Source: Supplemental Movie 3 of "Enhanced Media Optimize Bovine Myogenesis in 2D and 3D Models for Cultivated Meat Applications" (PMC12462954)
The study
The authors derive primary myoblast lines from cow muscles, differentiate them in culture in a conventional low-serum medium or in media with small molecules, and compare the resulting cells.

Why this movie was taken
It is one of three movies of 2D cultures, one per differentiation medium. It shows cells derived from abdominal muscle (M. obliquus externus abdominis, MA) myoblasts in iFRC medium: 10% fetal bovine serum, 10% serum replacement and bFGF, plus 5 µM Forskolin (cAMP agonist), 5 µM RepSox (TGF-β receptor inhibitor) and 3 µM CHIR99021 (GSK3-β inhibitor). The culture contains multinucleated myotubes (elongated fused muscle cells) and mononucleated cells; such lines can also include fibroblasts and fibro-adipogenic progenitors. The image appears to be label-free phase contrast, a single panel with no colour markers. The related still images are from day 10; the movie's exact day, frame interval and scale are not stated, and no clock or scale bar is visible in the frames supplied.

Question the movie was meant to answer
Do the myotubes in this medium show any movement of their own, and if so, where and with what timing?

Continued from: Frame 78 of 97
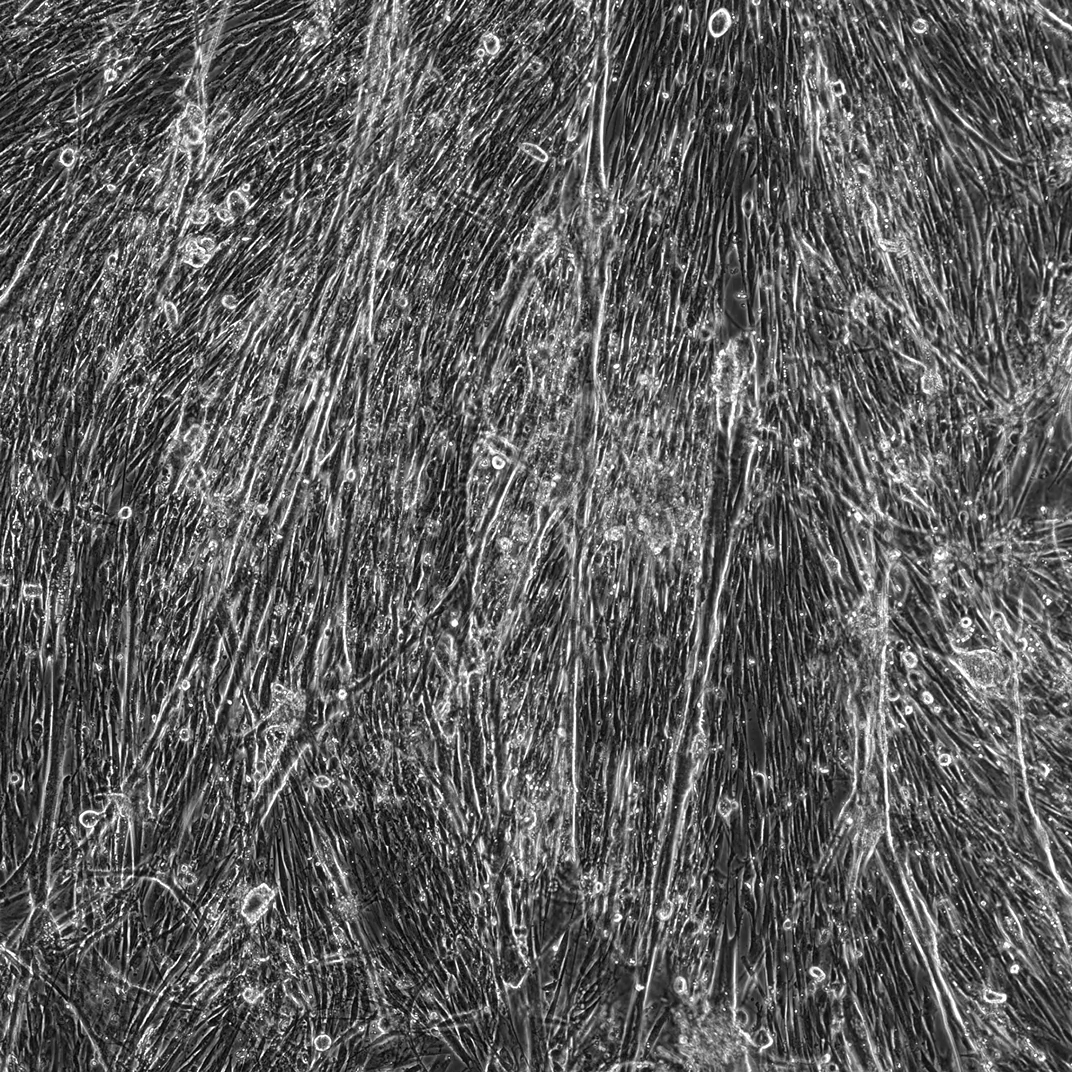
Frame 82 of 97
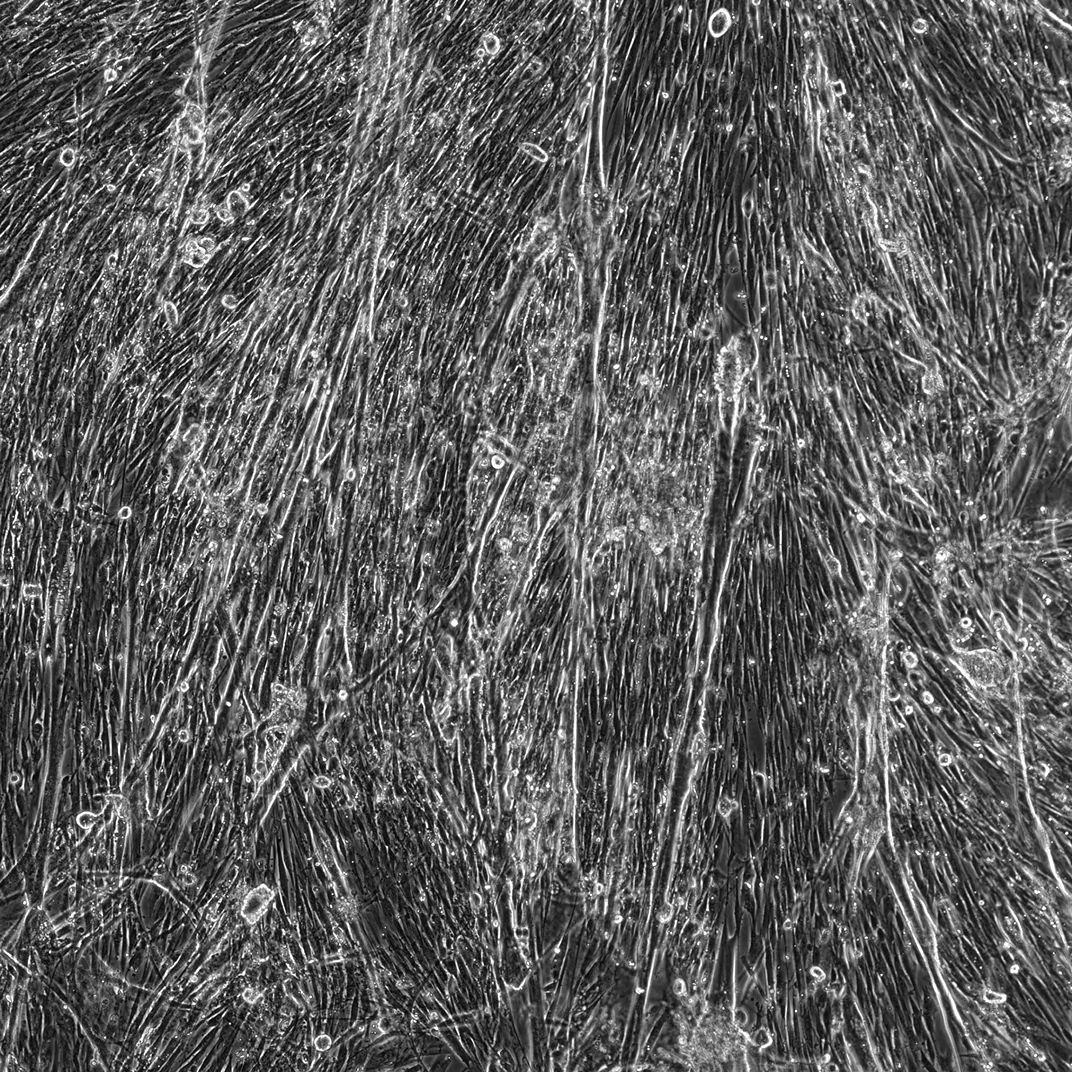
The two contractile groups separate clearly. The thick myotube begins to lengthen in the first step and keeps doing so, its granular end sliding toward the smooth patch without another shortening. The hub, by contrast, stays drawn into the field from frame 78 through 81, and the cables near the opposite edge stay displaced with it. In the last step the hub group lets go all at once: the junction jumps back toward the imaged edge, and the thick myotube's end and the small rounded body beside it swing sideways at the same moment.

That sideways swing is probably passive. The granular end had already released along its own axis, so the later movement comes from neighbouring strands that belong to the hub's group relaxing.

A pull held for four frames and then dropped suddenly fits sustained calcium and tetanus-like force, or twitches too fast for the sampling to separate. It also argues against a common disturbance of dish or focus, because one group relaxes while the other remains contracted. The spindle domains scarcely move while the hub group is held.

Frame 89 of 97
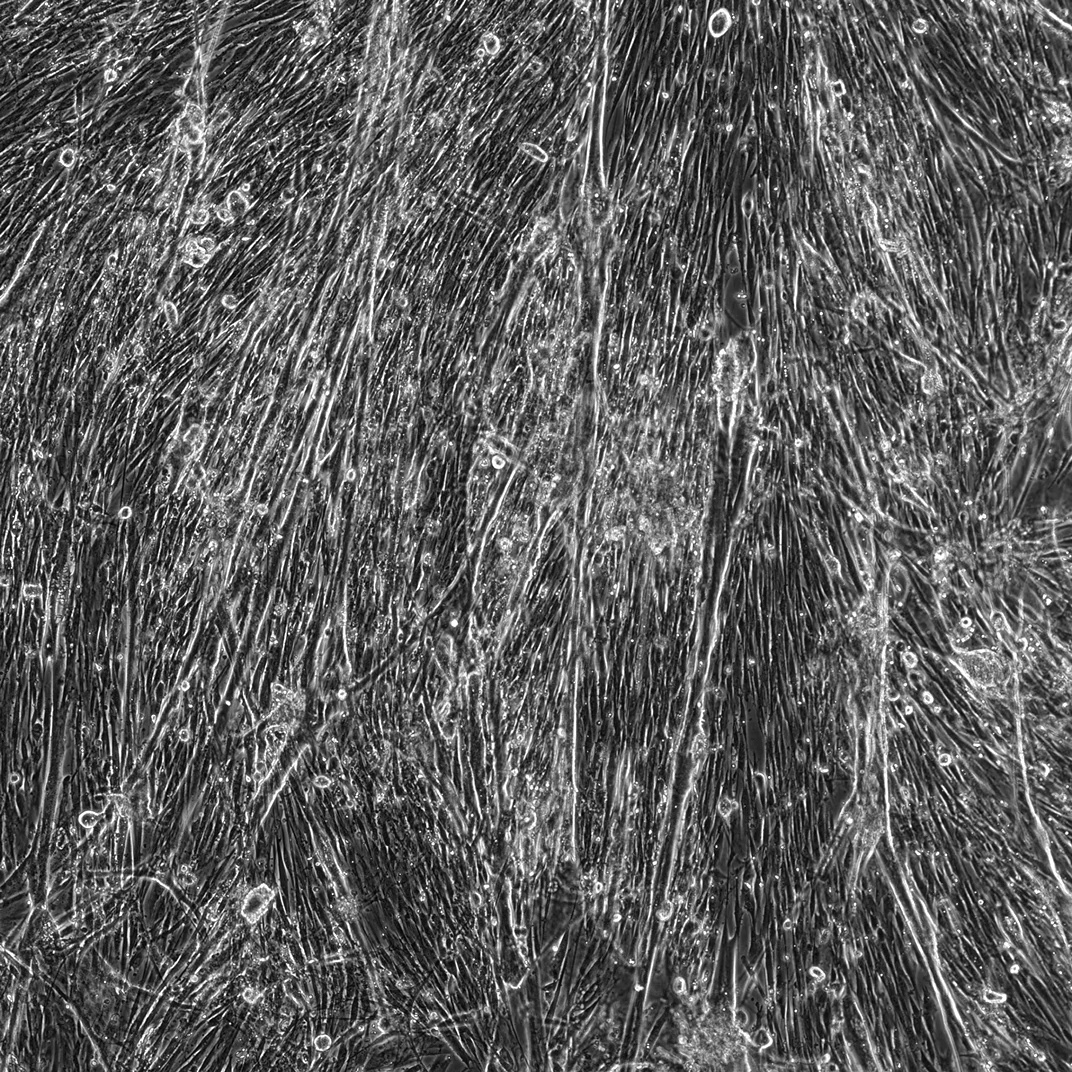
The hub's group twitches weakly while the thick myotube stays long, and then both contract. The hub is drawn part-way into the field at frames 83 and 87 and moves back out after each, with the cables near the opposite edge moving at the same times. The thick myotube keeps nearly its full length from 82 to 88. Its side process and the small rounded body beside it still rock, probably because neighbouring strands pull them sideways. In the last step the thick myotube shortens sharply and the hub is pulled inward with it, in the largest movement of the interval.

This order shows how a moving flank can mislead: sideways rocking is not proof that the myotube itself fired. Shortening along its own axis is the better sign, and it happens only once here.

The thick myotube's long rest, then a full twitch, fits a membrane that reaches threshold only occasionally, while weaker events nearby fail to recruit it. That would agree with incomplete coupling. The spindle domains are still, and the final relaxation is not yet visible.

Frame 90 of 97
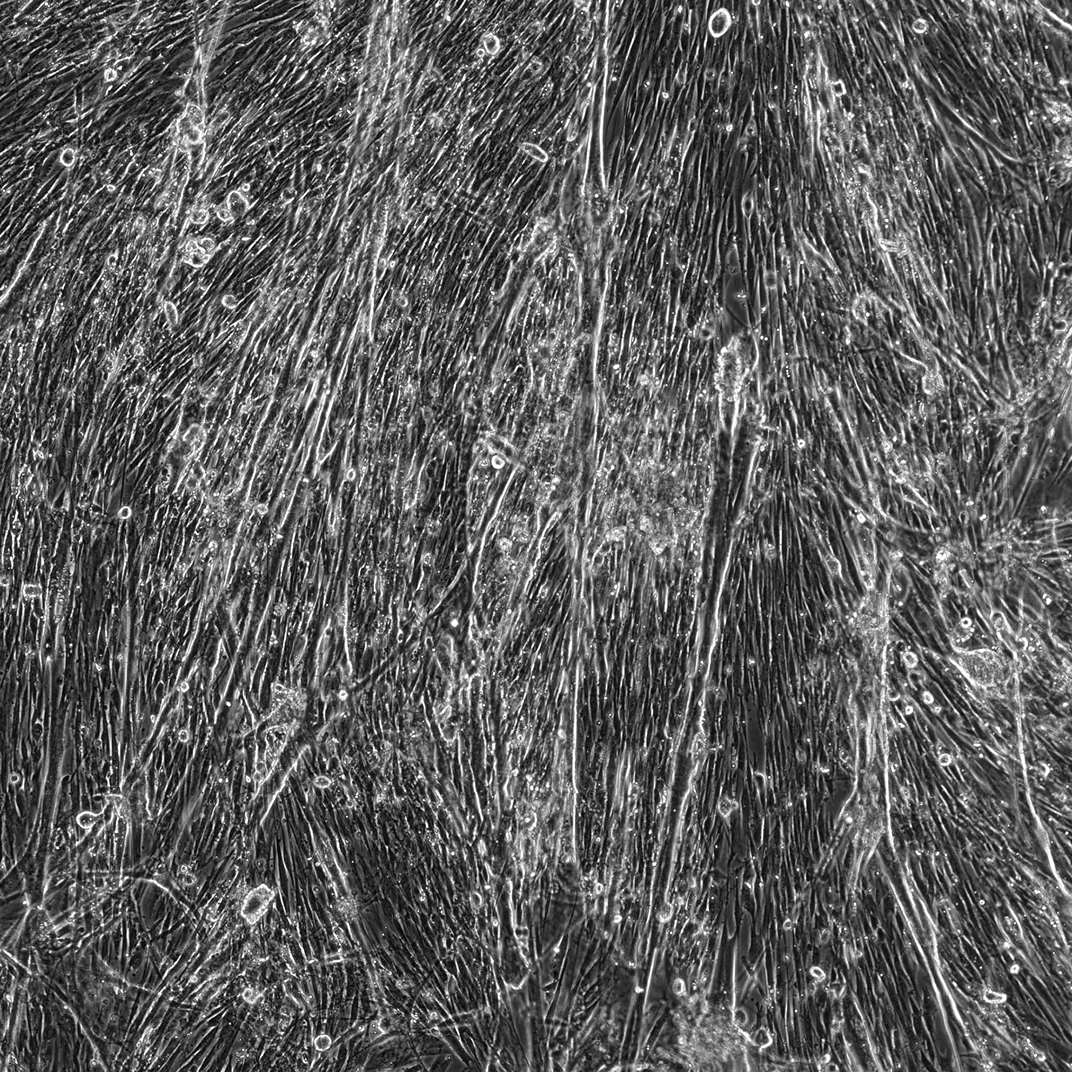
The myotubes relax together now, closing the contraction that began one step earlier. The thick myotube regains most of its length; its granular end moves back toward the smooth patch and sideways with the neighbouring strands, and the small rounded body beside the side process returns outward. The hub moves back toward the imaged edge with its ring-shaped body and arched strand. Other long cables lengthen in the same step, while the spindle domains hold still.

Release within a single frame step fits brief calcium release followed by re-uptake into the sarcoplasmic reticulum, with stretched attachments supplying the recoil. The pull was not held, so this looks like a separate twitch rather than the sustained force seen at the hub in frames 78–81.

Pull and release were both shared at this sampling, which strengthens the case for a common trigger for the larger twitches. Because each phase takes one step or less, a short conduction delay between sites would be missed.

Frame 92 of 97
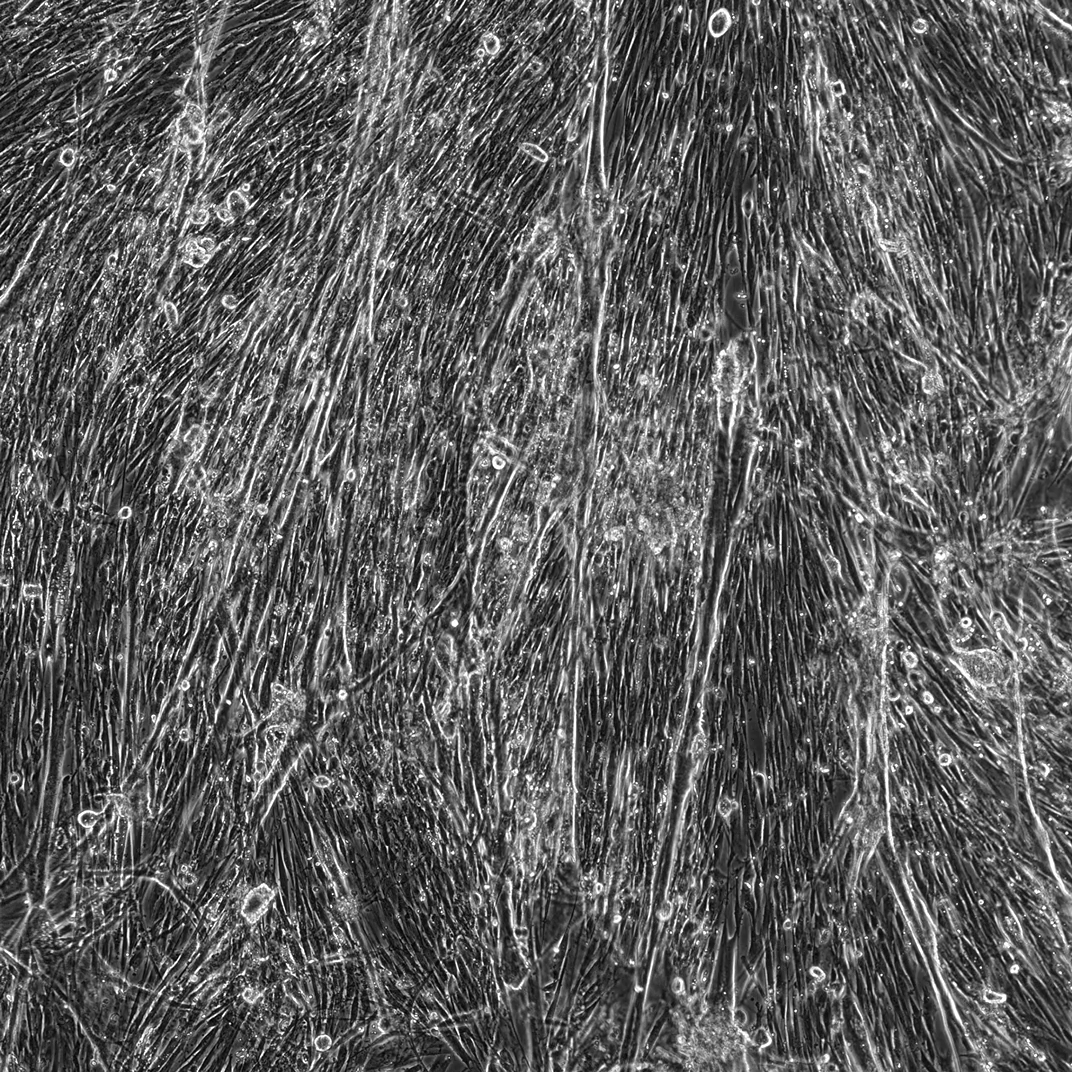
The thick myotube contracts again after almost no rest, and this time it leads. It has already shortened most of the way by frame 91, together with two other long cables, while the hub has hardly moved. By frame 92 the thick myotube is a little shorter still, the small rounded body beside its side process has been carried inward, and the hub has been drawn part-way into the field. The spindle domains and the rounded bodies within them hold still.

The lead of about one frame is the reverse of the pattern at 78–82, when the hub stayed contracted after the thick myotube had released. Neither group is therefore always the pacemaker, if either paces the other at all. Excitation could start in either and spread, or the two could fire on separate rhythms that sometimes overlap.

The gap from the previous contraction is about three frames, so the thick myotube's calcium re-uptake and membrane recovery are evidently fast enough to permit another twitch this soon. The hub's smaller pull could be weaker recruitment or passive tension from the cables. Relaxation is not yet visible.

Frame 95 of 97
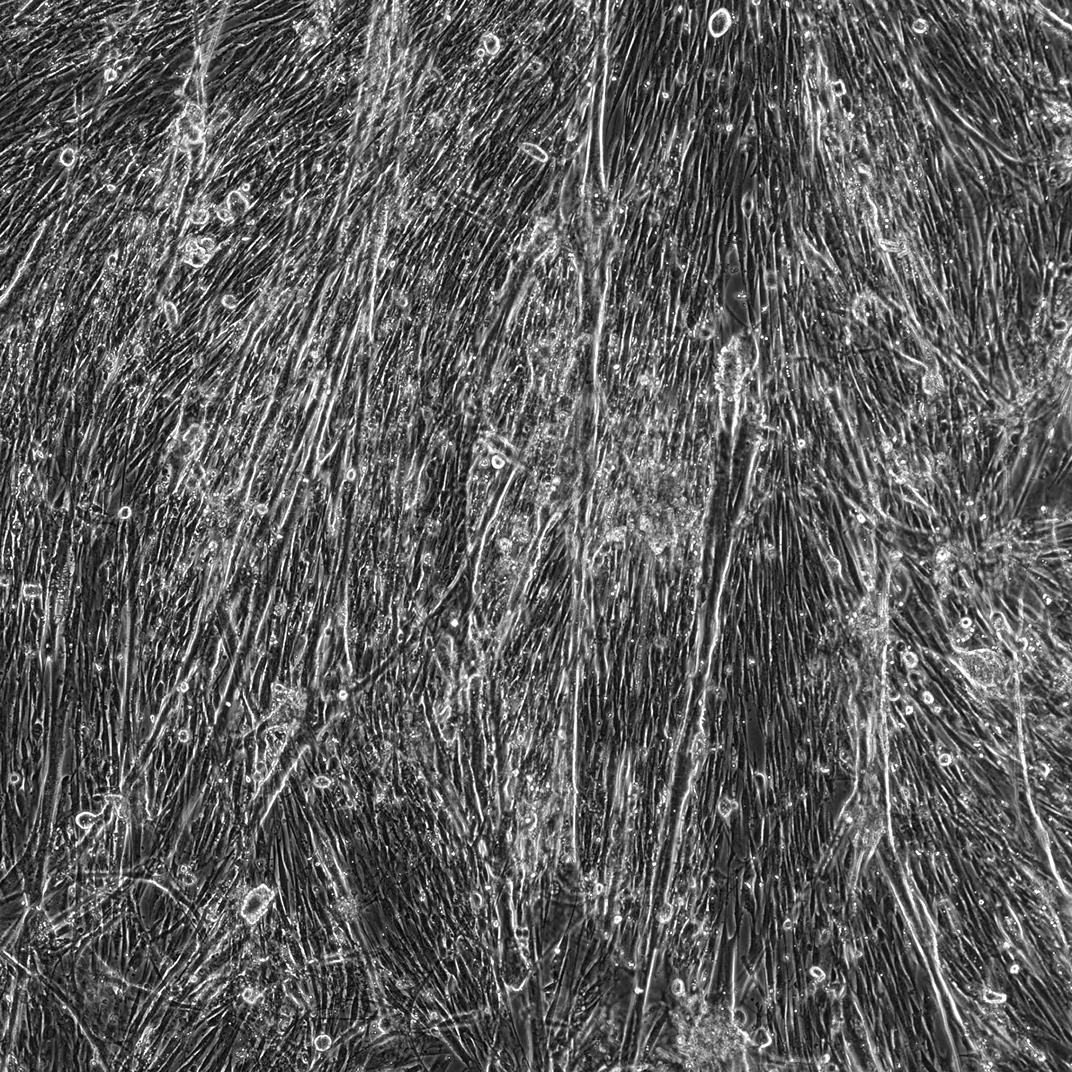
The thick myotube relaxes, but more slowly than before. It lengthens in three successive steps, its granular end sliding toward the smooth patch each time, and by frame 95 it is about as long as at any time in the movie. Its two companion cables lengthen too. Earlier twitches were released in one or two frames, so calcium may be falling more gradually here, or a weak second activation may be slowing the return.

The hub does not simply follow. It moves out toward the edge at 93, is drawn slightly back into the field at 94 and moves out again at 95, and the small rounded body beside the thick myotube's side process rocks with it. The hub's group thus gives a small extra twitch while the thick myotube continues to relax.

This again separates two groups that share large contractions but not every small one. The spindle domains stay still. A common disturbance would not move one group inward while the other lengthens, so the activity belongs to the myotubes.

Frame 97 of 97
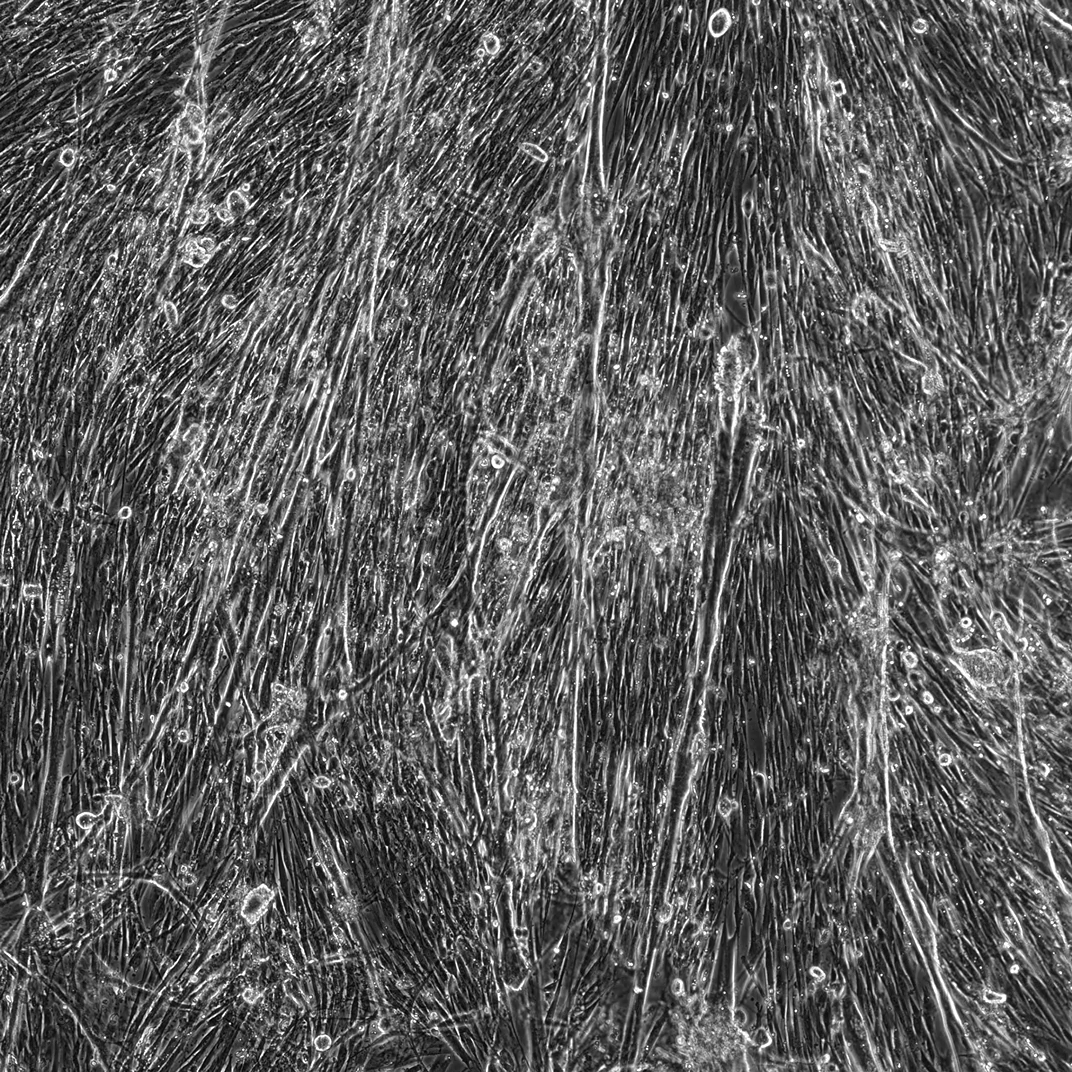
The thick myotube rests in its long state as the movie ends. The hub reaches its outermost position at frame 96 and is drawn slightly inward in the last step, with the strands beside the granular end, so a small twitch of that group may be starting. Full relaxation afterwards cannot be seen.

Over the whole movie, contractions recur from the first frames to the last, along many cables rather than at two sites, while the spindle domains between them stay still. About twenty shortenings can be distinguished, usually two to eight frames apart and irregular. The large ones are mostly shared across the field; smaller ones often involve only the hub's group or the thick myotube's group. The thick myotube also spends more of the last third in a longer state, as if it relaxed more fully or its attachments yielded.

Fast, repeated reversal suggests working excitation, calcium release and sarcomeres in these myotubes, though none was imaged directly. Shared timing would fit electrical coupling, but the movie cannot prove it. Nor can it say which of forskolin, RepSox and CHIR99021 matters.

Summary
This bovine culture holds probable myotubes, formed when myoblasts fused, within a dense sheet of unfused cells. In muscle generally, depolarisation releases calcium, myosin pulls on actin, and calcium re-uptake ends the twitch. The movie shows only movement, not these steps.

The myotubes twitch from the first frames to nearly the last. Many cables take part: the thick myotube with the granular end, other long cables, the strand hub near the imaged edge, and cables near the opposite edge. In large contractions the visible cables shorten while the hub is drawn into the field; in release they lengthen and the hub moves back toward the edge. The spindle domains between them stay still, so this is not drift or focus. Movements are small: the hub ranges over about 0.7% of the field's width, and the thick myotube changes length by about 1%.

Two groups usually act together but can separate. The hub's group held a contraction through frames 78–81 while the thick myotube relaxed; the thick myotube and its companion cables twitched without the hub at 72 and 74 and led it at 91. The excursion at frame 27 was a lengthening, and the hub's return by 29 was the probable contraction. The thick myotube spent more of the last third in a longer state.

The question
Yes: myotubes in this medium move by themselves, along many cables across the field. About twenty shortenings can be distinguished, mostly two to eight frames apart and irregular, some completed within one or two frames and some held or building over four to six (45–51, 78–81). Large ones are mostly shared at the resolution of one frame. Calling the shortened state contraction is probable, not certain, because cables continue out of view. Rates cannot be given without a frame interval, and spacings near two frames mean that faster twitches could be missed. In the companion movies, myotubes from the same muscle are essentially still in the conventional medium and contract around strand hubs in the other small-molecule medium (iFRhi). That links the activity to the differentiation media, from one movie each, without saying which component is responsible.

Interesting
1. Distant cables shorten in the same frame across spindle domains that do not move. Cultured rat myotubes also fire in near-synchronous bursts, attributed to electrical coupling or incomplete fusion [PMC5095645]. I am confident of the shared timing, unsure of its cause; tension through connected cables could contribute. Fast calcium imaging with gap-junction blockers and a myosin inhibitor would separate these.

2. The hub's group and the thick myotube's group sometimes part company (72–74, 78–82, 91). I am fairly confident of this. Weak coupling between two networks, or two rhythms that often overlap, could explain it. Imaging calcium in both groups while stimulating one would show whether excitation crosses.

3. The thick myotube becomes longer on average in the last third of the movie. I am fairly sure of the change, unsure of its meaning: fewer or better-separated twitches, slow yielding of attachments, or creep of the surrounding strands. A myosin inhibitor would reveal the true rest length, and traction-force microscopy would show whether resting tension falls.

